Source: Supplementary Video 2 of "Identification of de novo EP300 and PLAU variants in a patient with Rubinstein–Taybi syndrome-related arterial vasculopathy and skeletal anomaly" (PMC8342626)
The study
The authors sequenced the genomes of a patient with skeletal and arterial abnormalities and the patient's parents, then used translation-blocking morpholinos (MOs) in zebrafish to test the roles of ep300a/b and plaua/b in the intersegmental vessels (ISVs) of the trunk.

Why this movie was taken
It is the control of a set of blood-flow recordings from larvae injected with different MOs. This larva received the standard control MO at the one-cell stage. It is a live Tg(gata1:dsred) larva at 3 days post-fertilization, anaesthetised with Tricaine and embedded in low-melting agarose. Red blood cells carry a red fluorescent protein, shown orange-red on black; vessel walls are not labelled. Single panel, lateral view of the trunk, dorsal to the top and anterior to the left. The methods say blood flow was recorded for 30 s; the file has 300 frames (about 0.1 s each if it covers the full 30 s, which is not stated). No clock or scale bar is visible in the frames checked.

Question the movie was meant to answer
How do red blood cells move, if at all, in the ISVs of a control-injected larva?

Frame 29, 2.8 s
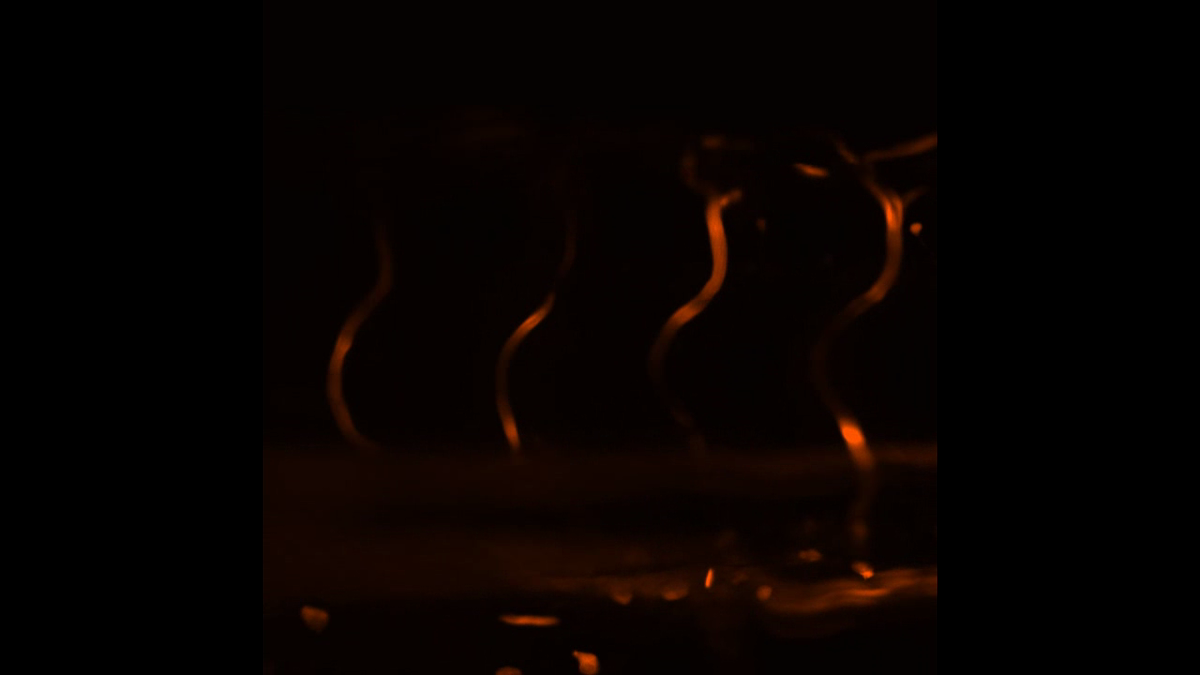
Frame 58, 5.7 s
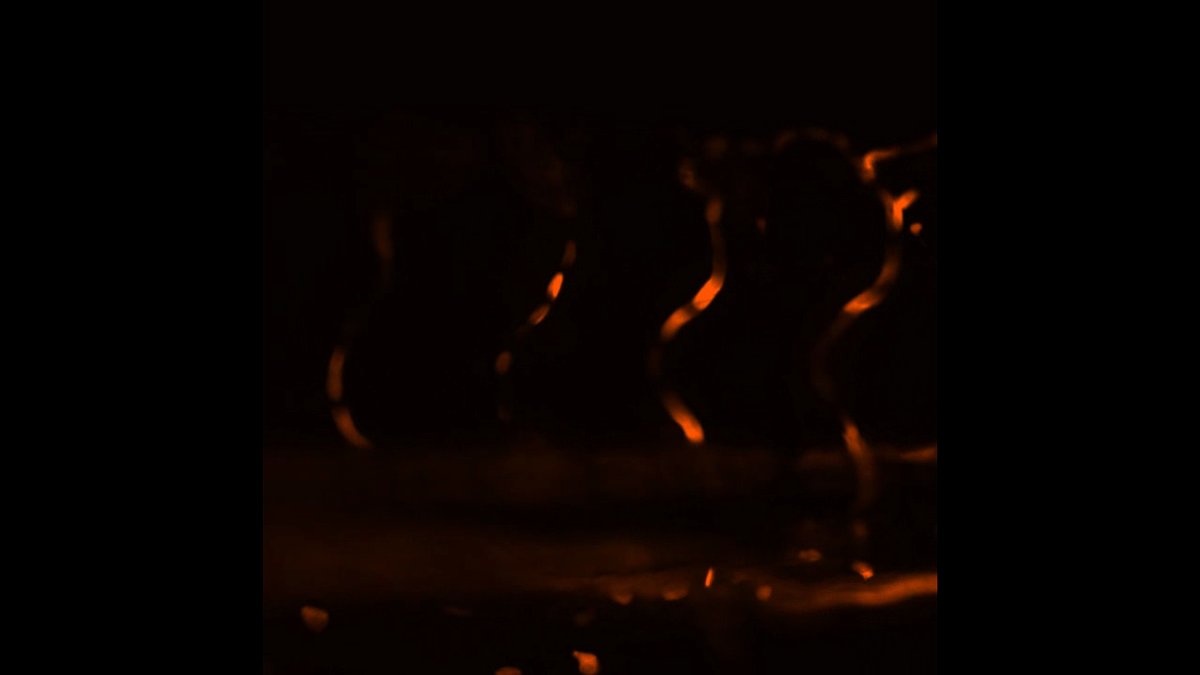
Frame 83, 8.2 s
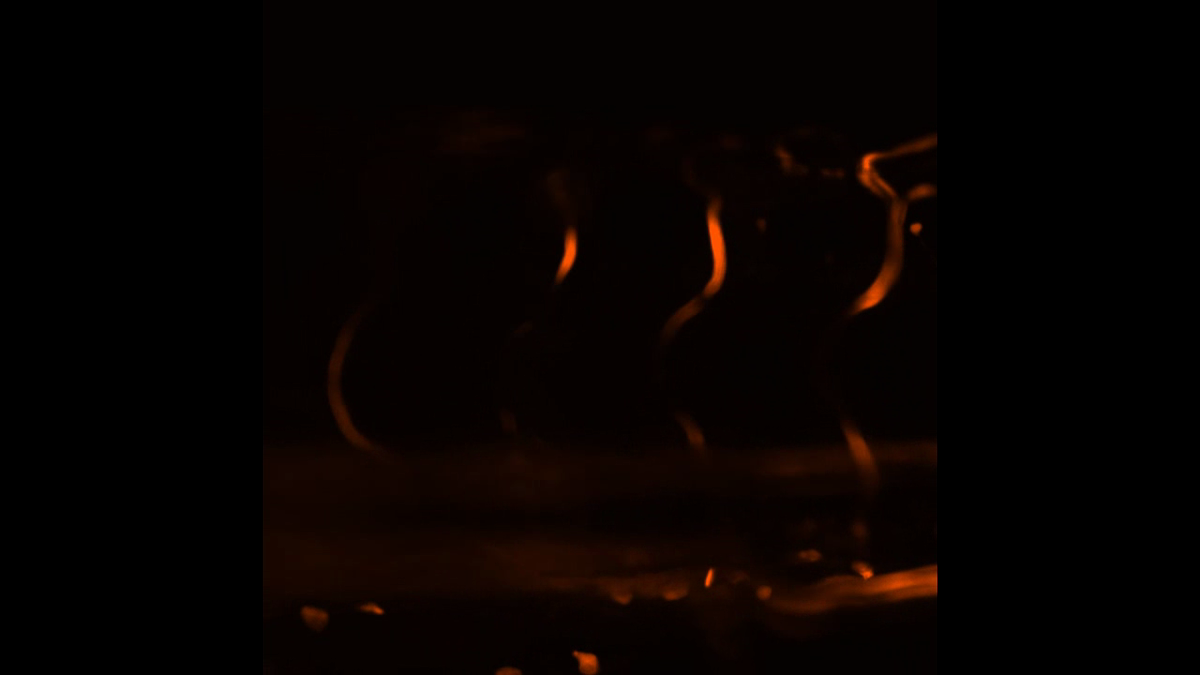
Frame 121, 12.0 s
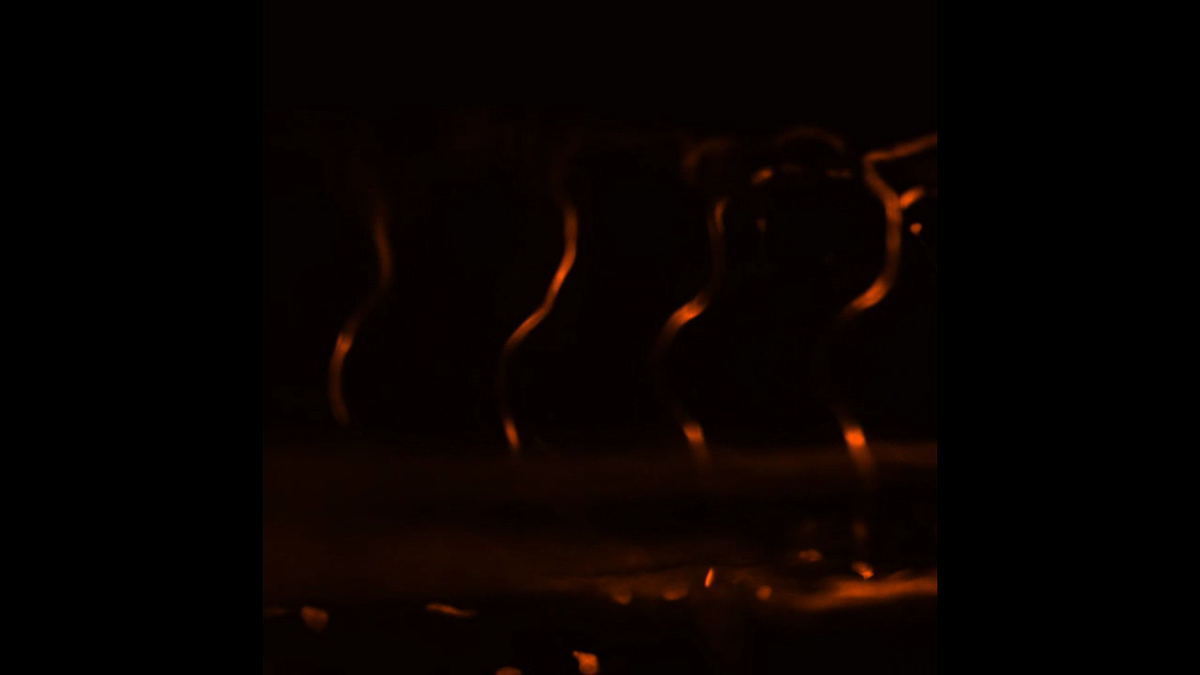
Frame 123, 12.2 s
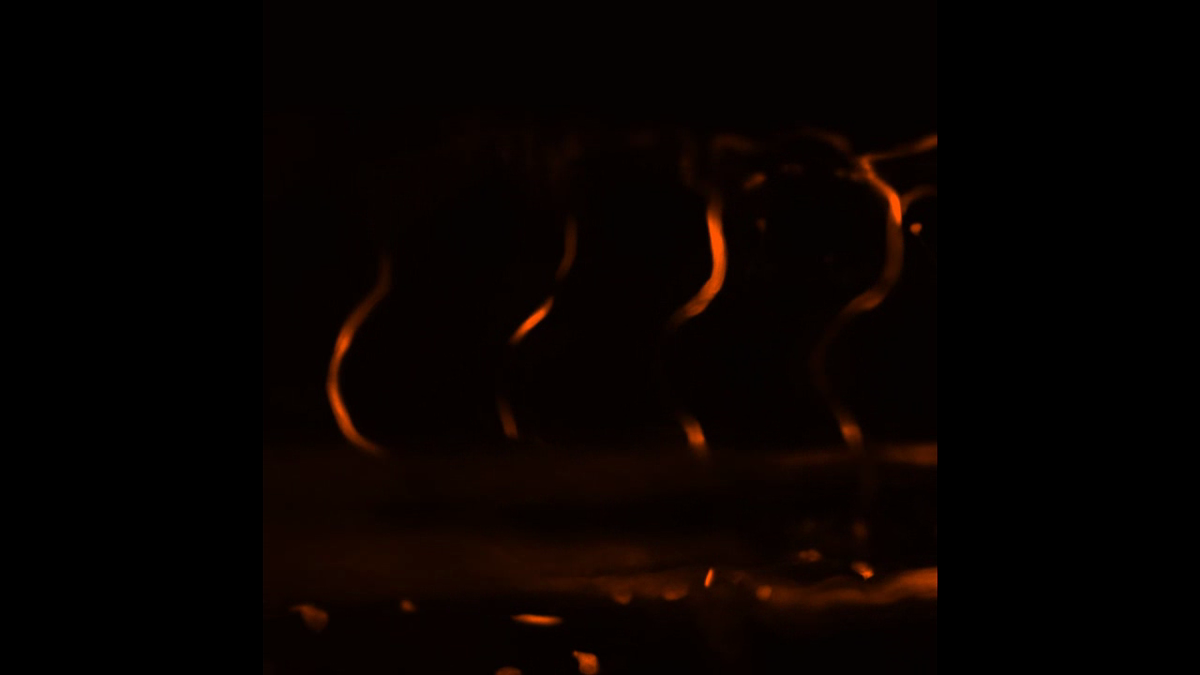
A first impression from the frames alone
Slow channel drains in both directions: a watershed between two intersegmental veins. Seen: cells in this short channel creep while ISV cells cross their vessel in under about a second. Some creep headward to the third ISV (about 1.7-2.5 s, 10-14 s, 24.1-27.0 s) and others tailward to the fourth (2.6-4.6 s, 16.6-19.2 s). At about 8-12 s both directions occur together, parting near a dip in the arch. Established: a segment joining two drains of similar pressure can have near-zero flow, and low shear can favour vessel pruning in zebrafish. Inference: this loop is a pressure null point and could be a candidate for remodelling.

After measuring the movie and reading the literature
Slow side channel feeds two veins at a fork
In one normal fish larva, about eleven blood cells in a very slow side channel left a fork toward one of two neighbouring veins (five one way, six the other), most of them seen arriving by a short feeder from above, and one stayed stuck for the last third of the recording.

What cannot be tested comes first: vessel walls, plasma flow, pressure and the later fate of this loop are all invisible in 30 s of labelled red cells, and there is no second control movie. The claim is therefore about cell paths in one larva.

Blood climbs ISV2, an artery, and returns through ISV1, ISV3 and ISV4, which run ventrally. Between the dorsal ends of ISV3 and ISV4 lies a fast arch and, beneath it, the slow channel the first reader noticed. The channel is real. Most tracked cells average 1.5-3.3 px per frame, with pauses and one quick run of 8, against about 9-12 in the bypass arch and 24-44 in the ISVs. No frames repeat.

The main correction is anatomical: the channel has an inlet. A short feeder descends from the dip in the arch and meets the channel near x 788. Of about 11 cells, 8 are resolved in this feeder before choosing an arm, three of them headward and five tailward. The other three are not resolved: one starts inside its arm and two are blurred against neighbours. In total five went headward and six tailward; none was seen crossing from one arm to the other, and one was undecided at the end. Each arm is one-way, far above a time-shuffled control. So flow does not alternate, and a plain segment between two drains is the wrong picture. It is a diverging junction with the divide at the feed point. Two overlapping vessels are unlikely, since both classes share a feeder, but only 3D imaging would exclude them.

The first reader also missed that one tailward cell lodges beside the ISV4 mouth from about frame 195 to 300, moving about a pixel. Both later cells that chose went headward, but 2 of 2 against 3 of 9 does not show diversion (p=0.18).

The cause of the slowness is untested. Similar outlet pressures would do it; so would a cell-sized bore. Repeated pauses at two places and the lodging suggest some contribution from bore or adhesion. The 'null point' and pruning ideas are inference.

The three other movies, all morphants, show slow or parked dorsal cells but no clean fork.

The source passages and figures I read concern ISV flow; Fig. 7A shows the slow cell unmarked. The nearest paper opened already describes opposing DLAV directions and occlusion by cells in this network; others cover the DLAV plexus and pruning of slow brain loops. What remains new is a single followed example.

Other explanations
1. Two overlapping vessels with opposite flow. For: single projection; 3 of 11 cells not resolved in the feeder. Against: 3 headward and 5 tailward cells use the same feeder and fork. The needed 3D wall imaging cannot be run here. Likelihood 0.07.
2. One segment alternating in time. Against: both directions coexist at frames ~85-140, neither arm reverses. Likelihood 0.03.
3. Unseen one-way flow. In the two windows tested (frames 48-72 and 198-238) nothing exceeds about 6.4 grey levels, against 11.3 for an injected 10-level streak; fainter cells and plasma remain untested. Likelihood 0.05.
4. Narrow bore, adhesion or plugging rather than near-equal pressures as the cause of slowness. For: pauses near x~765-780 and x~840, and a terminal lodging. Not separable; about 0.5 as a contributor to the fork reading rather than an alternative to it.
5. Artefact (repeated frames, noise). Below 0.01.

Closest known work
Nearest opened: PMC5747476 (passages). Same: zebrafish trunk; in different parts of the DLAV red cells flow toward head or tail; arteries and veins do not strictly alternate; a cell nearly blocks and slows its vessel. Differs: the passages I read do not track cells at one fork, and their model suppresses DLAV flow. What is left as new: one followed example of a slow fed fork between two adjacent veins, with a ~10 s lodging.
PMC3419171 (passages): midbrain segments with low, variable flow, often bidirectional before pruning (14/20), mostly H-type or loops. Differs: brain, fate followed, reversal in time; here no arm reverses and fate is unknown.
PMC10721208 (passages): trunk flow model including the DLAV, with unequal cell division at bifurcations; not this loop.
PMC8977097 (passages): DLAV becomes a plexus after 48 hpf, its maturation depending on flow and Vegfr.
PMC11480766 and PMC13351919 (abstracts only): red cells lingering at bifurcations, in microfluidics and in vivo.
PMC4401640 (abstract only): low-shear segments and regression.

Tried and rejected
Flow reversal within an arm: none. All cells through the feeder: only 8 of 11 resolved, so the earlier wording 'the cells arrive' was narrowed. Diversion after lodging: p=0.18. Hidden fast cells: none in two windows above the level where an injected streak was detected. Speed: one 8 px/frame run goes against uniform creeping. Repeat in Videos 3-5: a parked DLAV cell in Video 3; forward-and-back drift in a dim Video 4 segment that may mix overlapping vessels; a faint parked cell in Video 5; no clean fork. Videos 3 and 4 hold near-duplicate frames about every 11, so timings were not compared. Cannot be run here: wall reporter, plasma tracer, pressure, later re-imaging.

